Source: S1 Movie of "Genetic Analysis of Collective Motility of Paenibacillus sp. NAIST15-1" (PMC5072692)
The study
The authors isolated this rod-shaped, spore-forming bacterium from weed roots and the soil around them. They examine how it spreads over agar of different hardness, and use gene disruption to test which genes its surface behaviour needs.

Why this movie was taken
It is part of the basic description of the wild-type strain, with no mutation or added treatment. Cells were spotted on a 1.5% (hard) agar plate and incubated at 37°C for 6 h. A coverslip was then placed directly on the leading edge zone of the colony, and the cells were filmed under a video light microscope. There is one panel and no fluorescent marker; individual cells are seen in transmitted light and flagella are not labelled. The movie plays in real time; the printed clock runs from 17:42:57 to 17:43:17, about 20 s. Many frames are repeats (about 290 of 599 are distinct). Scale bar 20 µm.

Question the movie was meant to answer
How are wild-type cells arranged at the leading edge on hard agar, do they move, and does any movement differ between single cells and groups of different sizes?

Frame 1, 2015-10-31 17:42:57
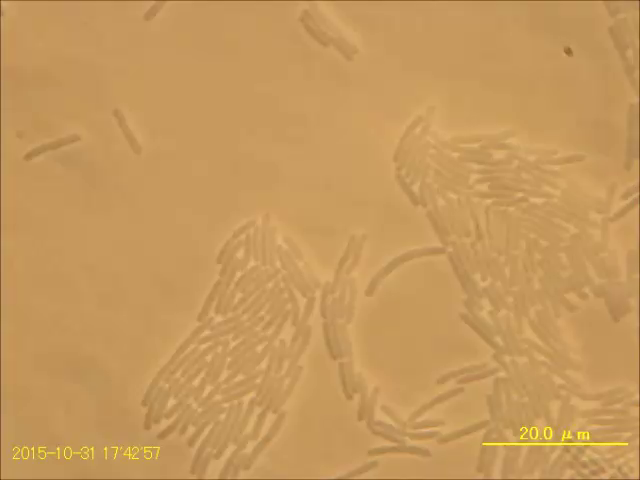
At the colony's leading edge, Paenibacillus cells have gathered into flat rafts on hard agar, with cells lying side by side and mostly sharing a local direction. In related swarming bacteria, rods carry many flagella around the cell body, and rotating these flagella drives them through a thin liquid film. On 1.5% agar that film is probably scarce, so friction and surface tension could pin a lone cell, while a group might pool thrust and trapped fluid. The experiment asks whether movement depends on group size; flagella are unlabelled, so their action must be inferred from cell movement.

At this moment the population includes every grouping needed for that comparison. Two large rafts, each of dozens of cells or more, narrow to tips where rods converge, and alignment shifts between neighbouring domains, most clearly in the larger raft. A slender file only a few cells wide lies between them, while single rods and a small cluster sit apart on open agar. Most rods are several micrometres long; a longer, curved one touching the larger raft may be an undivided cell or an end-to-end chain. The tapered tips suggest possible leading ends, but one frame cannot show direction or even motion.

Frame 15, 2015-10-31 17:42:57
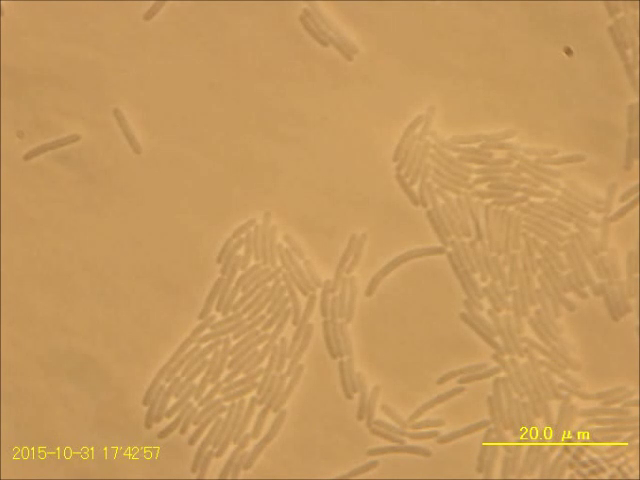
The smaller raft is already gliding: over this half second its tip, middle and rear all shift by about 0.2 µm in the same forward direction, a pace near 0.4 µm/s. That is far less than one cell length, so the raft looks almost still to the eye and neighbours keep their contacts. The slender file shifts by a similar small amount. In contrast, the lone rods and the larger raft's tip move by less than 0.05 µm, which argues against the stage or a bulk flow carrying the cells. Growth would be much too slow, so the raft is probably being driven by its cells' flagella, although rotation is unseen.

The pace is slow for a swarmer; in the related Paenibacillus vortex, rotating groups circulate at about 10 µm/s [PMC2268691]. Scarce fluid and high friction on hard agar could explain this, and the freshly placed coverslip could contribute. A difference between grouped and isolated cells is therefore hinted at, but half a second is too short to rest much on it. The long curved cell appears smooth, without an obvious division constriction, which slightly favours one elongated cell over a chain, although unlabelled septa could be missed.

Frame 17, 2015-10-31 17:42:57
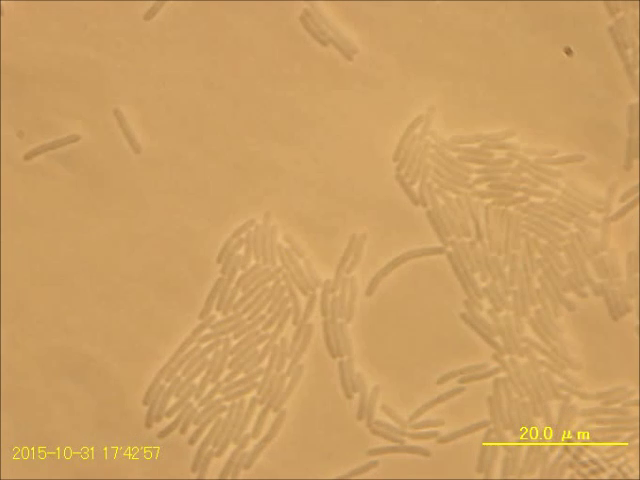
The cells show no resolvable change because less than a tenth of a second has passed. A raft gliding at about 0.4 µm/s would cover only some 0.03-0.04 µm in that time, well below one cell width. The smaller raft's rear does appear to jump forward by about 0.1 µm, but the whole image refreshes here, so this is probably movement from the preceding moments appearing at once rather than a burst of thrust.

The rafts keep their tips and internal packing, with no rod sliding past a neighbour, and the slender file, the long curved cell and the isolated rods hold their places. Stillness over so short a time says nothing about whether any cell is held by friction, or whether flagella are turning. The useful comparison will be how far a raft travels relative to the lone rods over seconds.

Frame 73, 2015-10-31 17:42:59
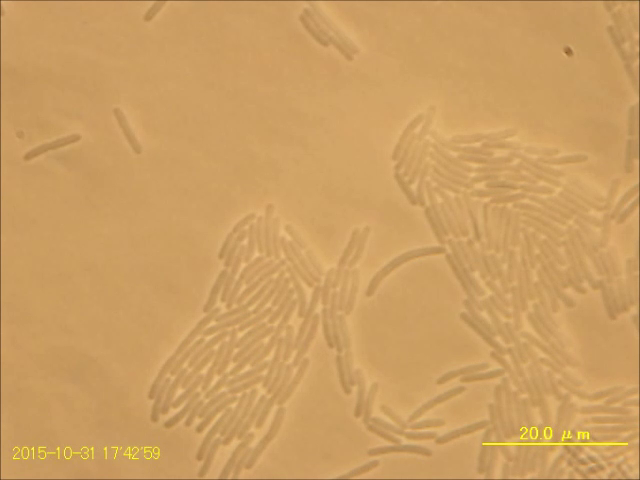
The smaller raft is gliding as a group. Its narrow tip advances about 1 µm in roughly 2 s, and its rear and flanks follow by 1 µm or more with most neighbours keeping their contacts, so the raft travels rather than stretches. Growth would be far too slow and would not draw the rear forward. Probably its cells' flagella push together through fluid held among them; the rotation itself is unseen.

The raft's flank closes on the slender file, whose leading pair shifts about 1 µm and whose bend shifts about half as far. They could be pushed, coupled through fluid, or self-propelled.

The lone rods and long curved cell stay in place, arguing against stage drift or bulk flow. The larger raft's tip also barely moves, so size alone does not ensure advance, yet the raft is not inactive: its interior on the side away from the file shifts forward by about 0.5 µm. On that same flank, a rod reaching in from the edge of the field slides more than 2 µm toward and along the raft, faster than anything else in view.

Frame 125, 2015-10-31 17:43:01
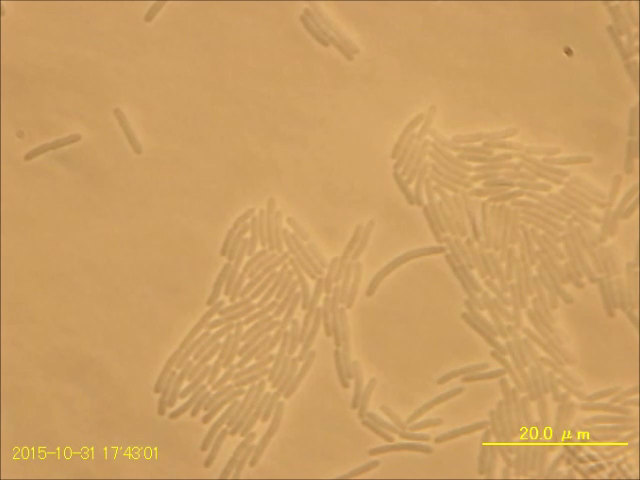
The smaller raft keeps travelling at about 0.6 µm/s, so its advance is sustained rather than a single jolt. Its tip and rear each move roughly 1 µm and neighbours keep their contacts. The rear cells shift obliquely, along their own long axes, while the tip moves more directly forward. That fits propulsion spread through many aligned rods better than a few leaders dragging the rest, though flagellar thrust is still inferred.

The slender file keeps pace at its upper end, and rods in its lower bend now slide up along the curve by about 1 µm, faster than before. Probably end-to-end contact or shared fluid couples them, but self-propulsion is also possible.

In the larger raft, the far interior and its outer rods move by about half a micrometre while the tip hardly advances; its differently aligned domains may pull against one another. The rod sliding in from beyond the field's edge travels nearly 3 µm along that far flank, about 1.5 µm/s, and comes to lie beside an edge rod. So a rod with few neighbours can move fast when it has a flank to slide along. The free rods and the long curved cell remain still, which still ties movement to contact.

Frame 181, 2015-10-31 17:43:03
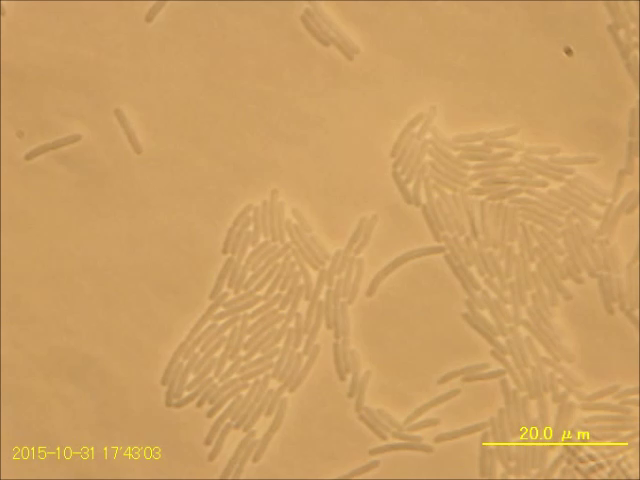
The smaller raft keeps gliding at roughly 0.6 µm/s, but its cells no longer advance equally. Tip rods and those at its outer rear corner move more than 1 µm, while the front shoulder on the same side and the trailing tail gain only about half as much or less. Neighbours stay packed, so the raft is deforming slightly as it travels, more like a crowd of separate movers than a rigid plate. Thrust or drag probably varies locally, perhaps with rod orientation and wetness of the agar.

The slender file's lower rods slide about 1 µm up the bend, at least matching its upper cells, so the file is being followed through rather than stretched. Contact with the raft still leaves pushing possible.

In the larger raft, one rod pokes nearly 1 µm farther outward on the far side, and the whole far interior again shifts about half a micrometre forward, while the apex stays nearly fixed. Cells inside are therefore moving without the group advancing, consistent with domains pointing different ways. The lone rods and the detached cluster of a few cells remain still: grouping that small is apparently not enough here.

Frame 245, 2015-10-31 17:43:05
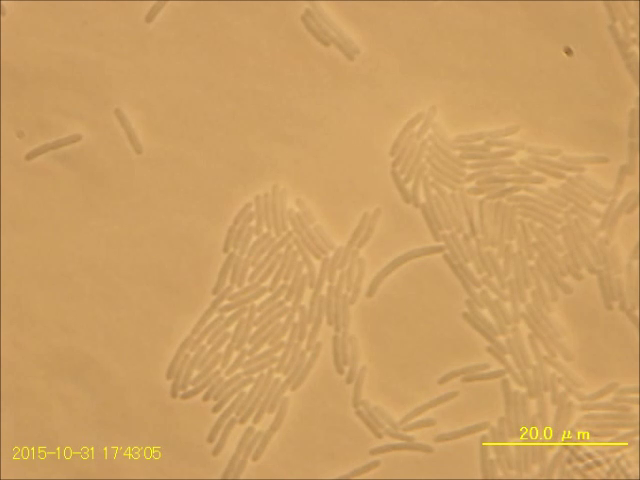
The smaller raft keeps gliding as a group, and its flank and rear are partly catching up with its tip. Front rods nearest the file advance about 1.5 µm and those at the outer rear corner more than 1 µm, along their own long axes, while the tip gains only about 0.7 µm and the front shoulder farthest from the file hardly moves. Unequal progress has thus swapped places since the last interval, when the tip was among the faster parts, so local thrust or drag probably fluctuates rather than fixed leaders towing the raft. Slower front rods may be meeting drier agar, though film thickness is unseen.

The slender file's leading pair moves about 1 µm obliquely outward, along its own axis and ahead of the raft contact, with lower rods following around the bend. That path suggests self-propulsion contributes, although pushing remains possible.

In the larger raft, the protruding rod slides about 1.5 µm outward, its fastest so far, and the far interior still shifts by 0.3-0.4 µm, while the apex stays put. The lone rods and small cluster remain still. The long curved cell moves by no more than about 0.1 µm, so touching a raft does not by itself bring raft-like speed.

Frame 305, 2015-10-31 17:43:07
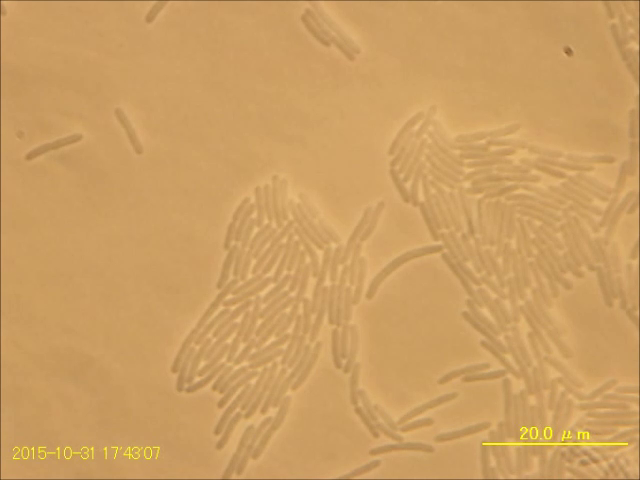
The smaller raft keeps gliding at about 0.5 µm/s, and its tip rods now lead its front again. The tip advances about 1 µm along its rods' long axes, while the outermost rods of the adjoining shoulder farthest from the file gain roughly half that, so the front becomes slightly more pointed. The rear corner keeps pace at about 1 µm, so the main body is not simply stretching. The fast and slow regions have changed again, supporting fluctuating local thrust or drag over permanent leaders; the tip may briefly have better wetted agar, but the film cannot be seen.

The slender file's leading pair slides nearly 1 µm obliquely outward, while rods at the lower bend follow. Diverging from the raft's tip again favours some self-propulsion.

In the larger raft, a rod on the flank facing the gap begins to slide out of the narrow base, gaining about 1 µm along its own axis, and the far protruding rod extends about 0.6 µm, yet the apex remains nearly fixed: local motility is not becoming net travel there. The far interior has slowed to about 0.3 µm. The long curved cell slips about 0.2 µm toward its free end. The lone rods and small cluster still do not move, though this sample of isolated cells is small.

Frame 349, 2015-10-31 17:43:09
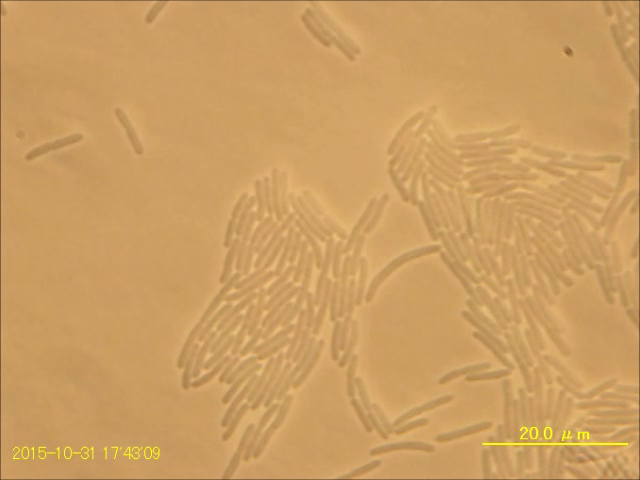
The smaller raft keeps gliding at about 0.6 µm/s, with tip and outer rear corner advancing roughly 1 µm or a little more. The shoulder farthest from the file splits: rods in its second row keep up, while the outermost rods gain only about 0.3 µm and are being slid past. Rear rods slide along their long axes, supporting propulsion shared across the group. A persistent lag confined to the outermost row points to drag at that edge, perhaps on drier agar, more than to weak thrust in a whole region. At the other end, one of the last tail rods gains only about 0.1 µm, so the raft is starting to leave it behind.

The slender file's leading pair also moves about 1 µm obliquely outward. Rods around the bend follow, and those near its start, far from the raft, slide toward the file by about half a micrometre or more. The raft cannot easily push cells from ahead, so self-propulsion is likelier there, although pulling through shared fluid remains possible.

The larger raft's protruding rod advances another 1 µm and nearly reaches cells across the gap, and the rod on its near flank slides 1.5 µm outward, while the apex barely moves. Lone rods and the small detached cluster remain still.

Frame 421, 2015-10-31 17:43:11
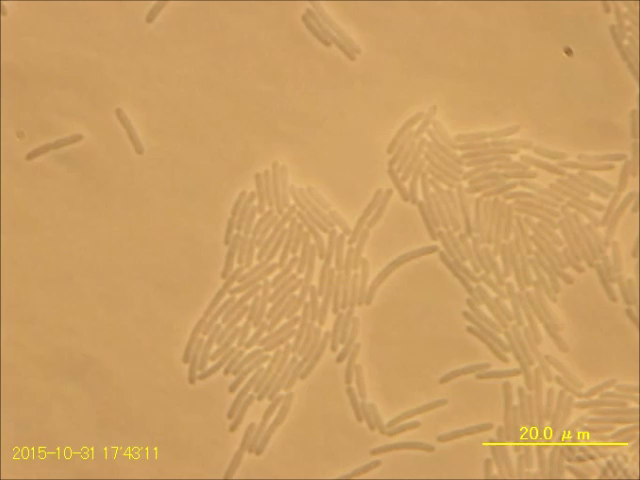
The smaller raft keeps gliding at about 0.5 µm/s. The tip and outer rear corner each advance roughly 1 µm, while the outermost rods of the shoulder farthest from the file again gain only about 0.2-0.3 µm, as expected if that edge carries lasting drag. Two of the last tail rods move little, about 0.1 and 0.5 µm, and a gap is opening between them and the body of the raft.

The slender file is still being fed from its far end: rods approaching the bend slide up to about 1 µm toward it, and its leading pair moves a little less. The file's outer rods now press close to the long curved cell's free end, while that cell slides about 0.4 µm along its own arc toward that end. Its other end keeps touching the larger raft, so the raft may be pushing it, though slow self-propulsion is possible.

Two rods move on the larger raft's near side. One slides just over 1 µm outward along the flank, and another slides about 1.5 µm into the narrow base below it while the rod behind barely moves, probably entering space the first has vacated. The protruding rod on the far side is almost at the cells across the gap. The apex, lone rods and small cluster remain still.

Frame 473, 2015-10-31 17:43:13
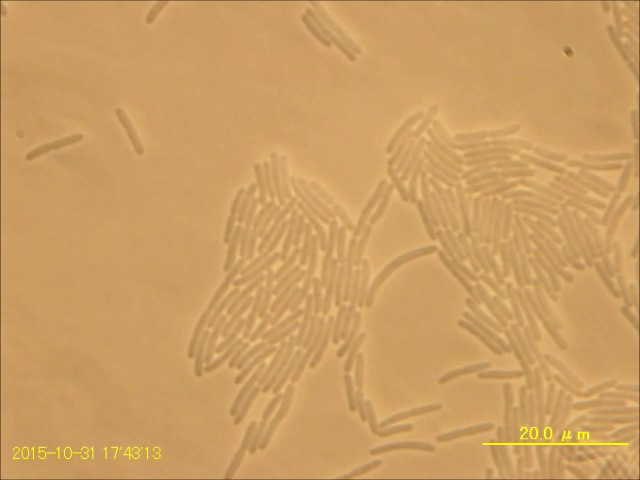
The smaller raft is still travelling as one group, with its tip gaining about 1.1 µm and its outer rear corner about 1.5 µm. The outermost rods of the shoulder farthest from the file again gain only about 0.2 µm. Because that edge has lagged in every interval, a lasting local drag, perhaps from drier agar, looks more likely than purely random fluctuation. The last tail rods are barely moving.

The slender file's two leading rods no longer advance together. The outer one, nearer the larger raft, meets that raft's flank at about 17:43:12 and is then slowed, gaining roughly 0.8 µm; its partner slides about 1.5 µm past it. Contact probably obstructs the first rod, while slipping between neighbours fits each making its own thrust, though flagella remain unseen. Rods feeding the bend slide about 1 µm toward it, but those farther back stay put.

On the larger raft's near flank, the same outer rod slides about 1.4 µm farther outward, and the protruding rod on the far side advances about 1 µm to reach the cells across the gap, yet the apex stays fixed. The long curved cell slips another 0.4 µm along its arc. The lone rods and small cluster remain still.

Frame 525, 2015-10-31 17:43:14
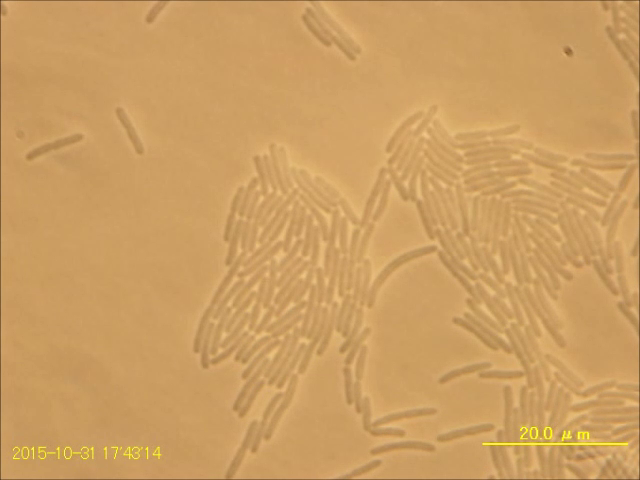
The slender file's front rod now also meets the larger raft. It slides about 1.5 µm past its partner, which is already against the flank and gains less than half a micrometre. The contacted flank cells do not visibly shift, so the groups have touched but have not exchanged cells or begun moving together. Rods at the bend keep feeding in by nearly 1 µm, while those farther back stay still, so movement has not spread to them.

The smaller raft keeps gliding at roughly 0.7-0.8 µm/s. Its tip and outer rear corner each advance about 1.2-1.3 µm, but the outermost rods of the far shoulder gain at most 0.4 µm, strengthening the case for lasting drag there. The tip rods also begin to swing, tilting by about 7° toward that slow shoulder. Faster rods on the side nearest the file could turn the front this way, as drag on one side would, though steering by the tip rods' own thrust is possible.

In the larger raft, edge rods slide outward on both flanks by less than 1 µm, yet the apex remains fixed. The lone rods and small cluster stay put, and the long curved cell slips a further 0.3 µm.

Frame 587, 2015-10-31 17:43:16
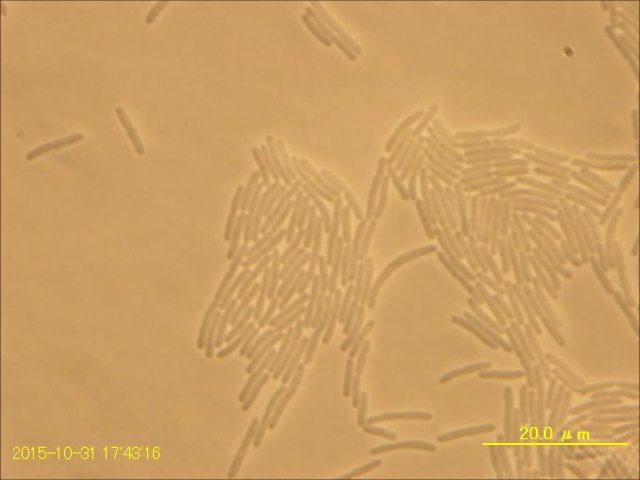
The smaller raft keeps gliding at roughly 0.5-0.8 µm/s with no sign of stalling overall. The outer rear corner gains about 1.5 µm and the tip about 1 µm, while its tip rods swing a further 6° or so toward the far shoulder, whose outermost rods hardly move. Rods just inside and behind that shoulder advance by about 1 µm, so its edge cells are being slid past, which fits a strip of high local drag that also helps turn the front. The hindmost two tail rods have almost stopped, while a rod just ahead of them slides about 1.5 µm toward the body, so cells with few remaining contacts are being left behind.

The slender file's front rod slides another 1.5 µm or so along the larger raft's flank, its partner following by about 1 µm. The flank cells still do not visibly yield, so the file is probably lining up beside them rather than pushing them. At the far end, two rods slide into the bend by about 0.5-1 µm and swing slightly, keeping the file supplied.

Inside the larger raft's far side, one rod slides nearly 2 µm into a gap between domains, so its cells still rearrange, but its apex, the lone rods and small cluster remain still.

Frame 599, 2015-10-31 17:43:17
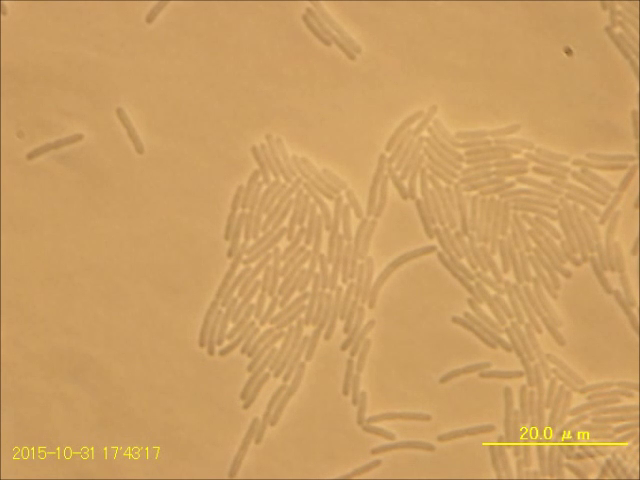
The smaller raft is still gliding as the recording ends. Its tip and outer rear corner gain only about 0.3-0.4 µm, but this interval lasts less than half a second, so the pace matches the earlier 0.5-0.7 µm/s and does not signal slowing. Most of its rods keep their neighbours, but the hindmost tail rods have stalled. The slender file's leading pair also creeps forward along the larger raft's flank by a few tenths of a micrometre, and no flank cell visibly responds.

The lone rods and small detached cluster have stayed put to the end, and the larger raft's apex nearly so. Over 20 s, sustained travel therefore occurred only in cells touching others, probably because a group pools thrust and holds fluid that a lone rod on hard agar lacks. Group size is not sufficient: the larger raft's far interior shifted about 3 µm, mostly in the first 10 s, and single rods slid several micrometres along its edges, but these movements pointed in different directions and did not carry the raft forward. The long curved cell slipped about 2 µm along its arc. The isolated cells are few, the coverslip may have affected them, and flagellar rotation remains inferred.

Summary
Paenibacillus cells at the hard-agar edge gather into flat rafts of side-by-side rods, and travel depends on contact with neighbours. Probably flagella on many aligned cells drive a raft through fluid held among them, although neither flagella nor fluid is visible. The smaller raft is gliding from the start (about 0.4 µm/s during 17:42:57) and continues to 17:43:17, mostly at 0.5-0.7 µm/s. Its tip gained roughly 10.5 µm and its outer rear corner about 13 µm, so the main body travelled rather than stretched, but its outermost shoulder rods gained only about 3 µm, the hindmost tail rods stalled from about 17:43:09-17:43:11, and the tip rods swung roughly 20° toward the slow shoulder after 17:43:11. The slender file moved with the raft, took in rods around its bend and packed against the raft's flank; its first rod reached the larger raft at about 17:43:12 and the next at about 17:43:14. The larger raft's apex hardly moved, although its far interior shifted about 3 µm, mostly early, and rods slid 6-8 µm along two of its edges. Detached rods and a small cluster stayed put. The long curved cell slid about 1.9 µm along its own arc.

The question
The movie answers it partly. Arrangement is clear: most cells lie in rafts with local alignment, with files, a small cluster and lone rods alongside (17:42:59). Movement is also clear: comparing 17:42:59, 17:43:07 and 17:43:17 shows the smaller raft and the file travelling while detached rods and the cluster stay in place. Grouping therefore goes with movement. Any size rule is unresolved: a file only a few cells wide kept pace with the raft, while the larger raft made little net progress. Large size does not prevent travel, because in the study's companion movie of a much bigger wild-type cluster on the same agar the cells advance about 8 µm in 20 s. In the related P. vortex, vigorous vortex formation likewise needs more than one cell [PMC2268691]. There are few lone rods and only one good example of each group, the coverslip may matter, and 20 s cannot exclude slow or intermittent movement.

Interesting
1. The smaller raft, whose rods mostly share a direction, travels, whereas the larger one, with differently oriented domains, rearranges inside and at its edges without advancing. Alignment may matter more than cell number. Confidence is moderate for the association, low for cause. Track many rafts and relate speed to size and alignment.

2. File rods follow one another around a bend, and a rod that initially lay beyond it slides several micrometres into line, while the last rods of the raft's tail stall as the body draws away. Cells may follow a wetted track or be coupled by contact. The following and the stalling are clear; the mechanism is a guess. Label flagella, image the fluid film, and mix wild-type cells with labelled flagellar mutants to see whether passive cells are carried.

3. The long curved cell slides toward its free end, mostly after 17:43:07. Raft cells probably push it, since the raft's nearby flank creeps the same way, but weak self-propulsion is possible. Confidence in the shift is high, in the cause low. Membrane staining would separate a chain from one long cell; tracking it with labelled flagella would test propulsion.

